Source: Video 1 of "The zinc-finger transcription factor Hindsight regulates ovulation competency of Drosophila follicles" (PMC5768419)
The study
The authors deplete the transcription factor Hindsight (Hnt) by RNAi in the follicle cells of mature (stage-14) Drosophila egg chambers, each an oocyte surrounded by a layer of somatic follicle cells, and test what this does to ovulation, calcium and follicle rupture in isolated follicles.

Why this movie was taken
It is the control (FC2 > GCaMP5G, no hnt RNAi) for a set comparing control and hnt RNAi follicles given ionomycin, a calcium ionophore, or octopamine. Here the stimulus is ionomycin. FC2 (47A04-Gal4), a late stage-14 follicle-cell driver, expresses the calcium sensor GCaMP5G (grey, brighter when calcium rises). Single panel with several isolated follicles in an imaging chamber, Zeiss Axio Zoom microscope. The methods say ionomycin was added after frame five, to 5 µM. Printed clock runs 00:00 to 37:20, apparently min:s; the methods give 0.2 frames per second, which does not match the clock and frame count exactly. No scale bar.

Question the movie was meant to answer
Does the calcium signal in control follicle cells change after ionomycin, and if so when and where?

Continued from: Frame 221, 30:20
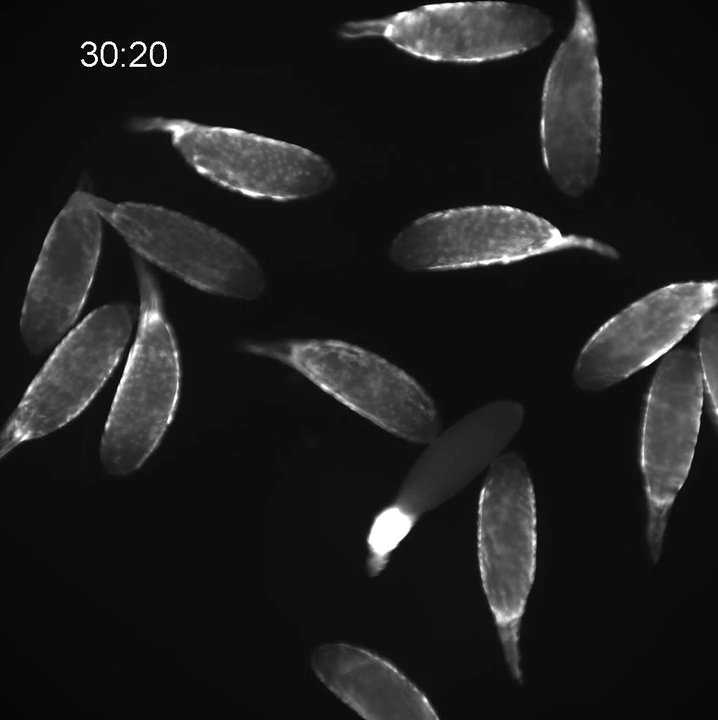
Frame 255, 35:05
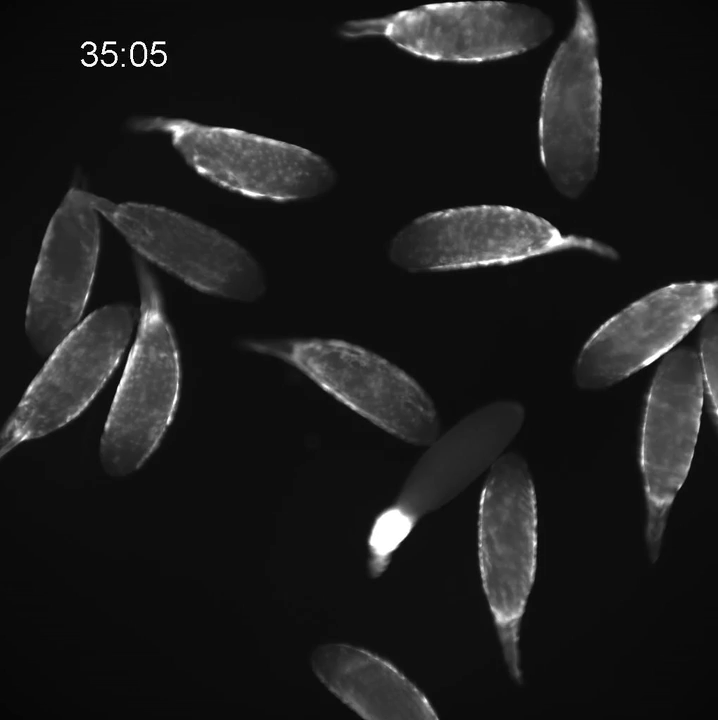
The follicle cells stay in the same state for nearly five more minutes: the intact layers have now held raised calcium for about 25 minutes, with no new pulse, while GCaMP5G declines slowly. The dimmest layer in the left cluster, which had about doubled, fades in proportion with the others. The stable speckles in the upper-left layer suggest fixed differences between cells or small groups, in calcium or sensor level, rather than ongoing pulses.

In the ruptured follicle, the cells remain as a compact, intensely bright plug around the appendages, so expulsion has stopped without visible loss of sensor. The leftmost follicle pivots slightly, but its layer and egg turn together, so this is passive movement.

The posterior tip of the right-of-centre follicle edges outward by about 1% of its length, and its dim cap looks slightly longer and smoother, while its layer and appendages hardly move along that axis. A growing cap preceded the one rupture, so this could be a very early opening, but the shift is too small to separate from settling. The upper-left follicle's tip does not advance.

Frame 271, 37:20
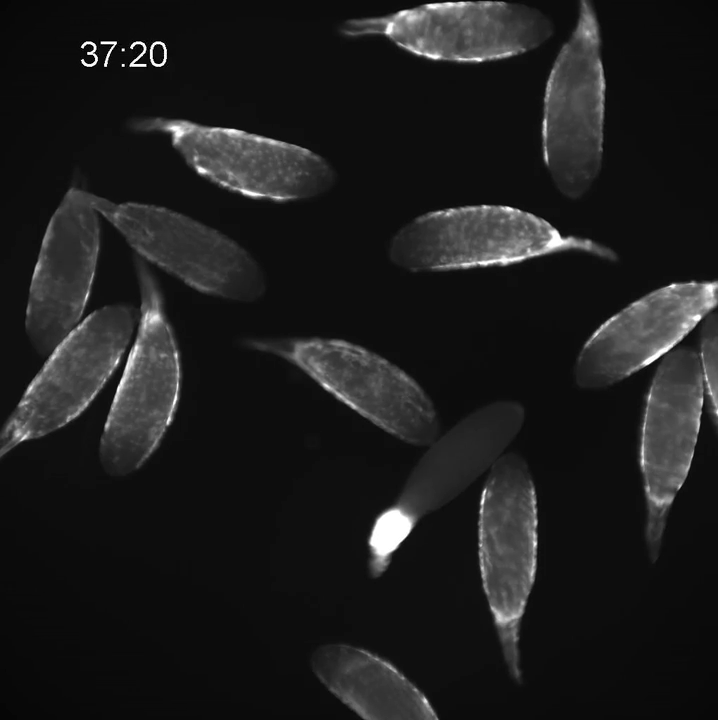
The follicle cells end the movie with calcium still raised, about 27 minutes into the plateau. GCaMP5G over the intact main bodies has fallen about 16 to 32% from its peak, through slow recovery or bleaching, but stays well above baseline, including in the dimmest layer of the left cluster. The slight outward shift of the right-of-centre posterior tip goes no further, so an early rupture there remains unproven. The upper-right follicle shifts sideways with its layer, which is passive movement. The ruptured follicle's cells remain a compact, bright plug, so expulsion has finished without visible loss of sensor.

For the movie's question, calcium in these control cells does rise after ionomycin: two pulses nearly in step across most follicles, at about one to two and four to five and a half minutes, then a rise from about 07:30 that is sustained by about ten. It is strongest over main bodies and weaker at posterior tips. Only one of about fifteen visible follicles clearly ruptured, so calcium reaches the layers well before most open. A later step such as Mmp2 activity, follicle maturity, or simply more time is probably needed. Whether this depends on Hnt requires the RNAi comparison.

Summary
Each mature follicle is an egg wrapped in somatic follicle cells. In vivo, octopamine raises calcium in these cells, and from other work this activates Mmp2, which opens the posterior layer. Ionomycin bypasses the receptor. At baseline (00:00 to 00:20) GCaMP5G was steady, dim over most main bodies and strong at many appendage bases. After ionomycin, most layers pulsed twice nearly in step, at about 00:45 to 03:35 and 04:05 to 07:00; in several layers a pulse spread from posterior to anterior. A third, larger rise began between about 07:20 and 09:00 and was sustained by about 10:20, probably because calcium entry matched or exceeded pumping. It peaked near 13:00 to 15:00, then declined slowly but stayed raised to 37:20.

The lower central follicle ruptured. Its egg began to edge out posteriorly from about 14:00, sped up from about 18:15, and was mostly bare by 21:45, while the layer's edge stayed nearly in place until late. The layer ended as a bright plug around the appendages by about 24:05. That is about ten minutes, like the 13 ± 5 minutes reported after octopamine (PMC4608792). Contraction probably drove expulsion, but force was not measured. No other visible follicle clearly opened.

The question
The movie answers this partly: it is clear that calcium signal changes after ionomycin and when, less clear where. Two shared pulses (about 00:45 to 07:00) precede a sustained rise. Main bodies rise two- to three-and-a-half-fold, including about twofold in the dimmest left-cluster follicle; posterior tips stay weaker. Since the bare egg glows about as brightly as unstimulated bodies, these ratios understate the sensor's true change. A focus shift near 00:30 brightened rims and blurred surface cells, so anterior changes are hard to judge. GCaMP5G gives no absolute calcium level and there is no vehicle control here. In the study's two hnt RNAi ionomycin movies most layers also show a delayed, sustained rise, without these shared early pulses, so ionomycin-driven calcium entry does not require normal Hnt; one dish each cannot say whether the pulses do.

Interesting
1. The first two pulses were nearly synchronous between follicles that share no gap junctions, yet crossed single layers slowly (about 4 to 7 µm/s, posterior first). A bath cue such as uneven ionomycin mixing may trigger relay within each layer. The timing is certain, the mechanism a guess. Test with innexin RNAi, store depletion and vehicle addition.

2. Only one of about fifteen visible follicles clearly ruptured, its egg starting to move about six minutes after its sustained rise began, while others stayed raised without opening. They may need more time, since over 90% of controls ruptured in three hours of ionomycin elsewhere (PMC6065002), or maturity or Mmp2 may set the delay. Test with longer movies, staged follicles and gelatinase activity in each.

3. Posterior tips stayed weaker, although the layer opens there. Several were hardly brighter than bare egg, so they may carry little sensor, hold less calcium, or be out of focus where they curve. I am confident of the dimness, not its meaning. Test with a co-expressed calcium-insensitive marker and confocal sections.

